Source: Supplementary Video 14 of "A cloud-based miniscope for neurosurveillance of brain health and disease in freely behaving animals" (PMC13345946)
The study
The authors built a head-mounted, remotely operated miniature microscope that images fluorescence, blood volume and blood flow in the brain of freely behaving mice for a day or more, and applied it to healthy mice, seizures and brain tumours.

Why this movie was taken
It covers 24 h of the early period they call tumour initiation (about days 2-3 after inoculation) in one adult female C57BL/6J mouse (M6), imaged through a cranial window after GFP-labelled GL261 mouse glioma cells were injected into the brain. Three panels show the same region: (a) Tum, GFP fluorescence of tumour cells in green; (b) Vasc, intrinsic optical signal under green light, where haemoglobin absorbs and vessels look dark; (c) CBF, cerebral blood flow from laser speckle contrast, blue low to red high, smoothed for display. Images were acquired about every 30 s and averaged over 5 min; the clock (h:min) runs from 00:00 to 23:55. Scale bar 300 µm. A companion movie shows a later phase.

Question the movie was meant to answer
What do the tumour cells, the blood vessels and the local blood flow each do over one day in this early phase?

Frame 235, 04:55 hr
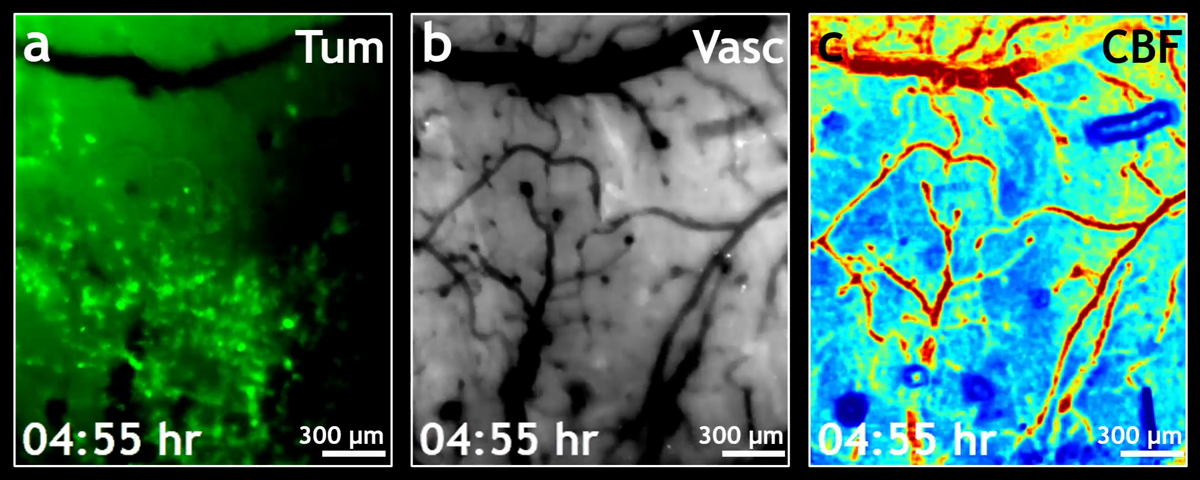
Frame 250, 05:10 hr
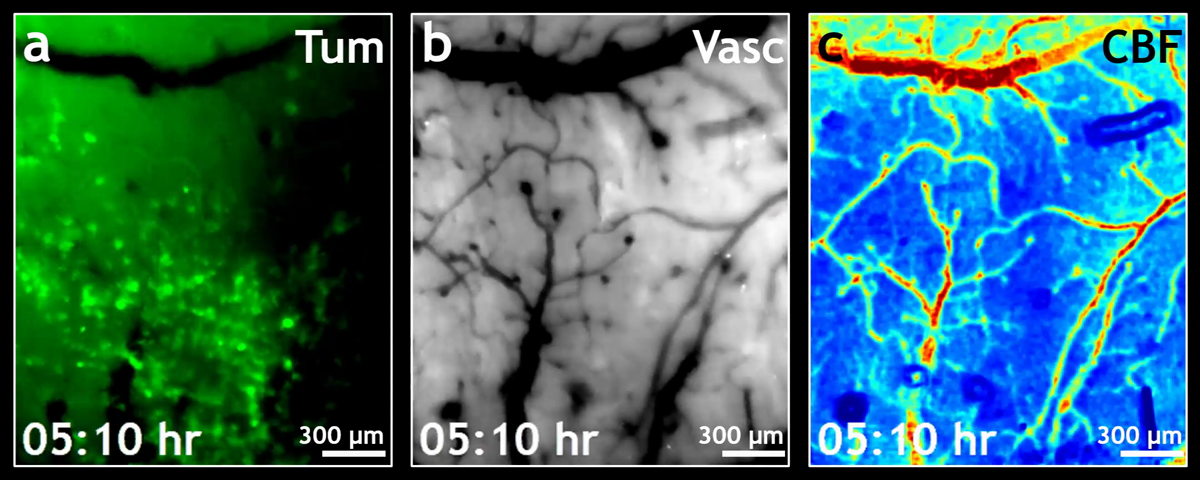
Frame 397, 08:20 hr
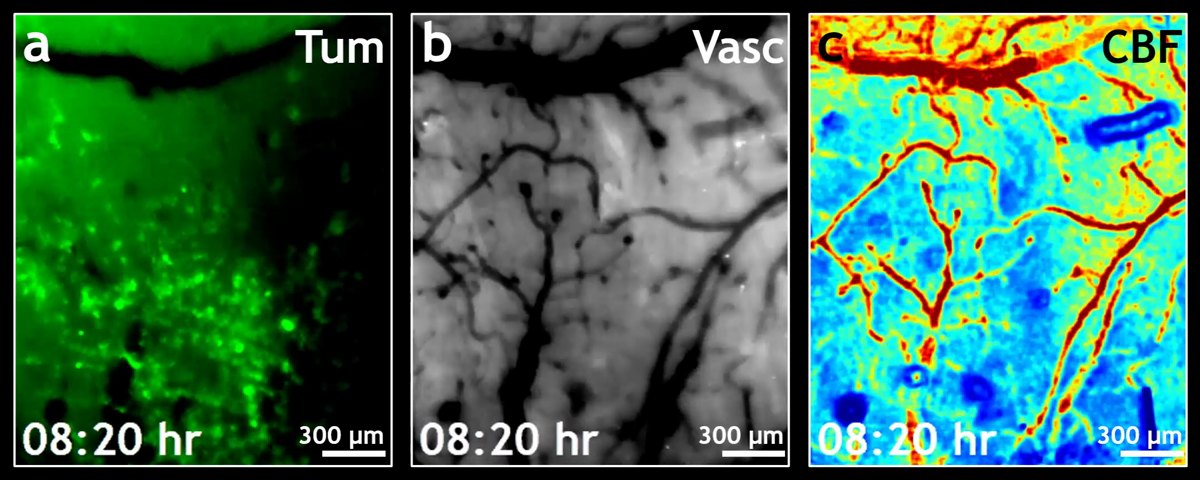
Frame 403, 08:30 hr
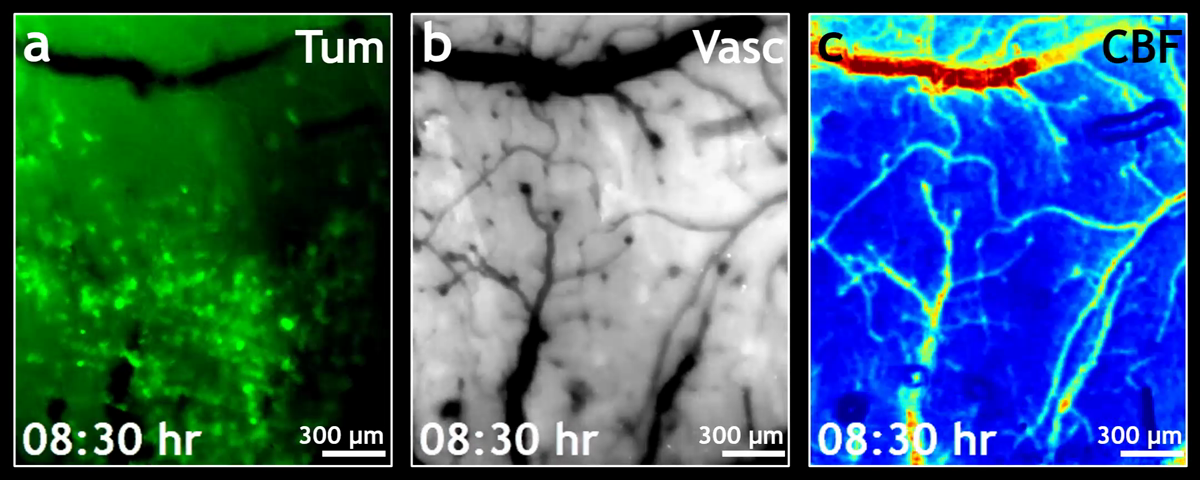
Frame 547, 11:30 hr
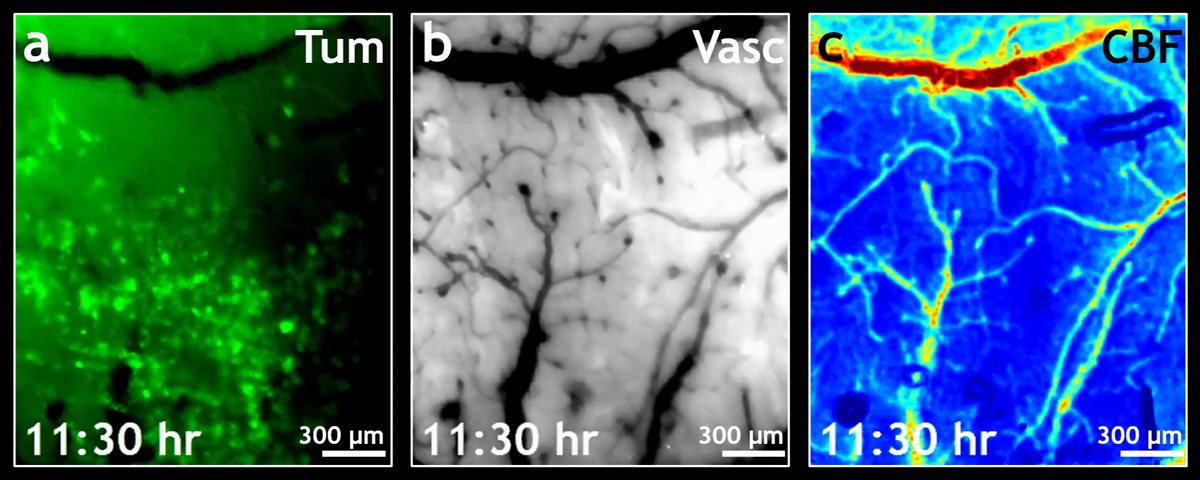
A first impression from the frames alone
Flow often outlasts vessel filling: arterioles pale and narrow while the flow signal stays high. The frames and notes show repeated episodes (05:05, 06:45, 09:10-09:25, 14:15, 17:55, 21:15-21:20, 22:05-22:15) in which arterioles thinned and tissue haemoglobin fell while speckle flow stayed near twice its resting level. Established knowledge: with other factors constant, arteriolar constriction raises resistance and should lower flow, so these phases need higher perfusion pressure, dilation of vessels that are not visible (penetrating arterioles, capillary pericytes), lower haematocrit, or motion that reduces speckle contrast. Inference: waking and locomotion after sleep would supply surface-arteriole constriction together with neural demand and raised pressure. Most of these phases follow filling rather than precede it, which suggests a regulated sequence more than random movement. Motion remains the main alternative.

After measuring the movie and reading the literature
Activity keeps flow signal up after arterioles settle
In one mouse with an early brain tumour, 21 five-minute periods of high blood-flow signal with little arteriole filling all fell during or within about ten minutes of bursts of movement, so the flow either truly rises with activity or is partly inflated by movement.

The deciding test, raw speckle exposures beside an accelerometer or sleep recording, cannot be run here. What can be shown is when the mismatch occurs.

Over the day, flow signal, tissue haemoglobin and surface arterioles mostly rise together (r = 0.78 for flow and haemoglobin). The reader's exceptions are partly real. At 06:45, 09:10-09:25 and 17:55 the flow index stayed at 47-60 while arterioles were at their resting level. They were not clearly narrower than rest. Other named times fail: 05:05 was still filled, 21:15-21:20 had high haemoglobin, and 22:05-22:15 hardly filled at all. Only 11 of 80 high-flow bins had arteriole contrast at or below rest. Flow lagged arterioles by a median 2.4 min in 14 of 18 events, under one bin, and did not lag tissue haemoglobin. A regulated sequence is therefore weakly supported.

The paper's Fig. 6j plots movement for this mouse, and its flow peaks match this movie. All 21 tail bins lie within 10 min of a movement burst, 18 within 6 min; shifted controls gave 7.7 on average and never more than 14. At the same haemoglobin, active bins carried about 15 index units more flow. The opposite mismatch also exists: ten quiet bins were strongly filled with only modest flow. These may be sleep, which was not recorded. A healthy mouse shows the same direction, with five of five high-flow, low-volume bins active. However, its tallest volume bins were mostly active, and the later tumour movie shows no such mismatch in 58 high-flow bins.

So behaviour accounts for the timing; cause is untested. Real hyperaemia is favoured (about 58%). Within movement bursts flow still followed arteriole filling (r = 0.79), and in one burst, at 04:10-04:25, it sat at rest, which pure movement would not readily give. That same episode also shows activity does not always sustain flow. A wide static mark barely rose and absorbance did not blur. Movement remains a serious rival (about 28%): the mark sits near the colour floor, glass marks cannot report brain movement, and published motion estimates are hourly and omit this mouse. The flow map is also smoothed against a reference, so flow inside a vessel is not independent of its surroundings.

Constriction on waking is known from Turner 2020, where, in head-fixed mice, Doppler flow followed diameter. What remains new is small: in one freely moving mouse, movement changes how much flow signal accompanies a given filling.

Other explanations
1. Movement lowering speckle contrast in activity, about 28% as main cause. For: the excess tracks activity in both mice; exposures 20-50 ms; about 10 images per bin, so a few bad exposures could lift a mean; jitter slightly higher in tails (0.121 v 0.083 px); two narrow static marks have residuals near +1.0. Against: the widest static mark rises 1.1 (from 5.8) while tissue rises 25.9; absorbance is not blurred (-0.010 +/- 0.009); flow sat at rest for 4 bins inside one activity burst; within activity flow still follows arteriole contrast (r = 0.79) and haemoglobin (0.85). Not excluded: the mark is near the colour floor, and marks on glass cannot report brain movement under it. Supplementary Fig. 13 gives only hourly positions for M1-M5, not M6. The decisive test, raw frames with an accelerometer, cannot be run here.
2. Display smoothing and 5-min mixing of states, about 9% alone. Fine structure is taken from a reference map and rescaled over about 100 um, so vessel flow is not independent of tissue; it cannot make a field-wide rise.
3. A regulated sequence with hidden distal dilation, pressure or haematocrit changes, about 5%: unmeasured, and no lag against haemoglobin.
4. Tumour-specific, below 5%: a similar activity-linked excess in healthy M2.

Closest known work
PMC7758068 (Turner 2020, opened, passages): nearest. Same: large sleep dilation, constriction within seconds of waking. Differs: head-fixed, EEG-scored; Doppler flow follows diameter and awake whisking adds only 0.4%.
PMC9941497 (Bojarskaite 2023, opened, passages): REM dilation, constriction on awakening, dilation in locomotion. Passages read report no blood-flow measure.
PMC6893036 (2019, abstract only): locomotion raises cortical oxygenation, modulated by respiration.
PMC10112282 (2023, abstract opening): models translation lowering speckle contrast.
PMC12361817 (2025, abstract opening): faster (0.05-0.25 Hz) speckle vasomotion in awake mice.
Left as new: in one freely moving mouse, flow reading exceeds what filling predicts in activity, and the reverse in quiet.

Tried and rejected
Lag against tissue haemoglobin: none; hysteresis at matched flow: none. Arterioles narrower than rest: not in the good tails. Blur in tails: none. High-frequency test of the smoothing formula: structure correlation 0.89-0.96, not decisive because fixed anatomy gives the same. SV15: no discordance in tissue haemoglobin. Activity always raises flow: contradicted at 04:10-04:25. In SV7 the tall HbT bins were 75% active at 10-min digitisation, against my reading that volume spikes belong to quiet. loopTop and the vein branch were badly centred and left out; artery identity is by appearance. Activity bursts were read by eye from a small figure, about +/-5 min.

